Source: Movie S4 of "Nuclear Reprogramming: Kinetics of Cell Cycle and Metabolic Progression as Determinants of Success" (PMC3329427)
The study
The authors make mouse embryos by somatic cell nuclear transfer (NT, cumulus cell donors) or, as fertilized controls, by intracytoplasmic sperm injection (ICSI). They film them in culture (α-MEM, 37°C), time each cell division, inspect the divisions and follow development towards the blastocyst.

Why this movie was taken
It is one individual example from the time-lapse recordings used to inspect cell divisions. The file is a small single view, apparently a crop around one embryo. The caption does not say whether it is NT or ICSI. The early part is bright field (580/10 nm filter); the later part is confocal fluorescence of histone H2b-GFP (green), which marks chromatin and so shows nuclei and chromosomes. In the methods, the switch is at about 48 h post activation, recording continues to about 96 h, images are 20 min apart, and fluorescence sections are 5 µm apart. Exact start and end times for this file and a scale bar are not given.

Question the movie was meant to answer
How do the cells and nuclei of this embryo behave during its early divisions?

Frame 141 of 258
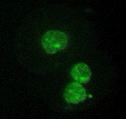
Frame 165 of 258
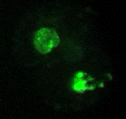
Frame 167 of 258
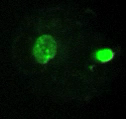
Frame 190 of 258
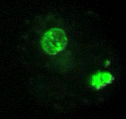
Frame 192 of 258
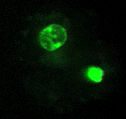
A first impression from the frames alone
All visible chromatin moves to one side in one mitosis, and the other half of the cytoplasm becomes a nucleus-free cell: a possible monopolar exit. Seen: at frames 162-165 loose chromosomes point from the main mass toward one side of the embryo. By frame 167 nearly all chromatin is one smooth mass displaced toward that side, with one small piece left behind on the inner side. It decondenses into one nucleus (169-177), and a chromatin-free cell is later distinct beside it. Established: a functionally monopolar spindle can send all chromosomes to one pole while furrowing still occurs. Inference: the strays at 162-165 may have been leading chromosomes drawn to a dominant pole, not passive failures. This would explain the rapid displacement, the piece left behind and the uncoupled cytoplasmic split by one mechanism. A second chromatin set outside the imaged depth is not excluded.

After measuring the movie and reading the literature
One-sided failed mitosis leaves a nucleus-free part
In one mouse embryo, a cell that had already failed to divide and held two nuclei entered mitosis again, put nearly all of its visible chromosomes into a single nucleus at the embryo's edge, and left other cytoplasm beside it with no visible nucleus; how this happened was not tested.

This is one event in one cell, and the deciding tests could not be run: the file has no z-stacks, spindle marker or membrane marker. What is seen is the movement of chromatin. Why it moved is untested.

The lower blastomere divides its nucleus at frames 122-124 but does not keep its daughters apart; two nuclei return to lie against each other. The authors show the movie for this, as failed cytokinesis followed by 'fusion' of the nuclei. The first reader's event begins where their figure ends.

At 162 both nuclei have condensed into one figure. It lasts about five frames (80-100 min), with loose chromosomes to the right, and scatters at 166. One frame later nearly all visible chromatin is a smooth mass at the embryo's edge. Its centre moves 20 px in each of two successive frames while a debris speck stays still. A small piece trails inside. The mass opens into one nucleus, and the cytoplasm below becomes a separate part with no visible nucleus, clear by about 172 and still outlined at 204-232.

The main doubt was a second chromosome set out of depth. An upper blastomere supplies a control: after dividing at 152-157 its product shows only as a blurred glow of 25-37 units. The lower region reads at most 14.8-17.8, close to the 14.3-15.8 of 158-165. A small faint spot near (48,83) is unidentified, and a set too deep to glow is not excluded. Brightness cannot settle how much chromatin was retained, because the proxy fails on a normal division.

The interpretation is only partly supported. A one-poled exit would explain the delay, the missing two-mass anaphase, the move to the edge and the empty cytoplasm. Plk4-depleted mouse embryos do this with spindles imaged. Against it, strays point at -16 to +3 degrees while the mass ends at +47 to +56, the mass is band-like at 164-165, and the delay is much shorter than after Plk4 loss. Slippage with cortical pinching remains a serious rival; the next condensation, at 185-191, also ends as one mass.

It is not the rule. The other two-nucleus mitosis I saw, in Movie S5, made one plate and divided cleanly, so the count is 1 of 2. Induced binucleate mouse blastomeres usually become bipolar. Sampling S2, S3 and S5 gave no repeat.

The paper lists unipolar spindles among scored errors, but the text, legend and figure I read neither assign one to this event nor mention the empty part. I judge it a real, incompletely described example of a known kind of failure.

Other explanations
(a) Mitotic slippage without an organised pole, with cortical contraction moving the mass and cutting off cytoplasm: about 25%. For: scatter at 166, unresolved second condensation at 185-191. Against: nearly all chromatin gathers into one smooth mass within 20 min.
(b) Bipolar division with the second set outside the imaged depth: about 13%. For: band-like mass at 164-165; one upper nucleus was hidden until about 144-147. Against: that nucleus lay behind another in projection, whereas the lower region is uncovered and shows no nucleus-sized glow. A set too deep to glow is not excluded.
(c) A membrane already present before 162, with both nuclei on one side: about 12%. For: membranes cannot be seen after frame 107. Against: chromatin of both nuclei forms one figure, and the notch appears only after 167.
(d) Degenerating cell: about 5%. For: late compact nuclei and no progress. Against: the nucleus decondenses at 169-181 and condenses again.
(e) Drift or splice at 162-193: excluded by the stable speck. A brightness jump occurs only later, at 195-196.

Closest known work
Nearest: PMC3898710 (opened, passages read). Plk4- or Cep152-depleted mouse embryos form monoastral spindles; after delay, monoasters move to the cortex and attempted cytokinesis yields anucleate fragments (described for Plk4). Same: mouse cleavage stage, cortical move, nucleus-free cytoplasm. Left as new: no depletion, the cell was already binucleate, and one nucleus-free part is seen rather than several; the spindle here is unseen.
PMC6811537 (opened, passages read): drug-made binucleate mouse blastomeres usually form two spindles that fuse into one bipolar spindle; only 33% of divisions lack an observable defect. Differs: bipolar outcome.
PMC10875028 (opened, passages read): review; multipolar cleavage divisions can leave empty blastomeres. Differs: multipolar.
PMC5945782 (opened by word search only, no match). PMC3813513 and PMC6972754 (abstract openings only): abnormal segregation in cloned and IVF mouse embryos.

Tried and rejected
Placing this embryo in S2, S3 or S5 by template matching gave no convincing match (best r 0.74), so NT versus ICSI stays unknown. Summed or size-corrected brightness as a test of chromatin retention was rejected: projection, saturation (up to 149 px) and post-mitotic brightening make it non-discriminating. Outline solidity as a furrow clock was too noisy. Drift was rejected with the debris speck. A hidden second set was tested against an out-of-focus nucleus and judged unlikely, not excluded.

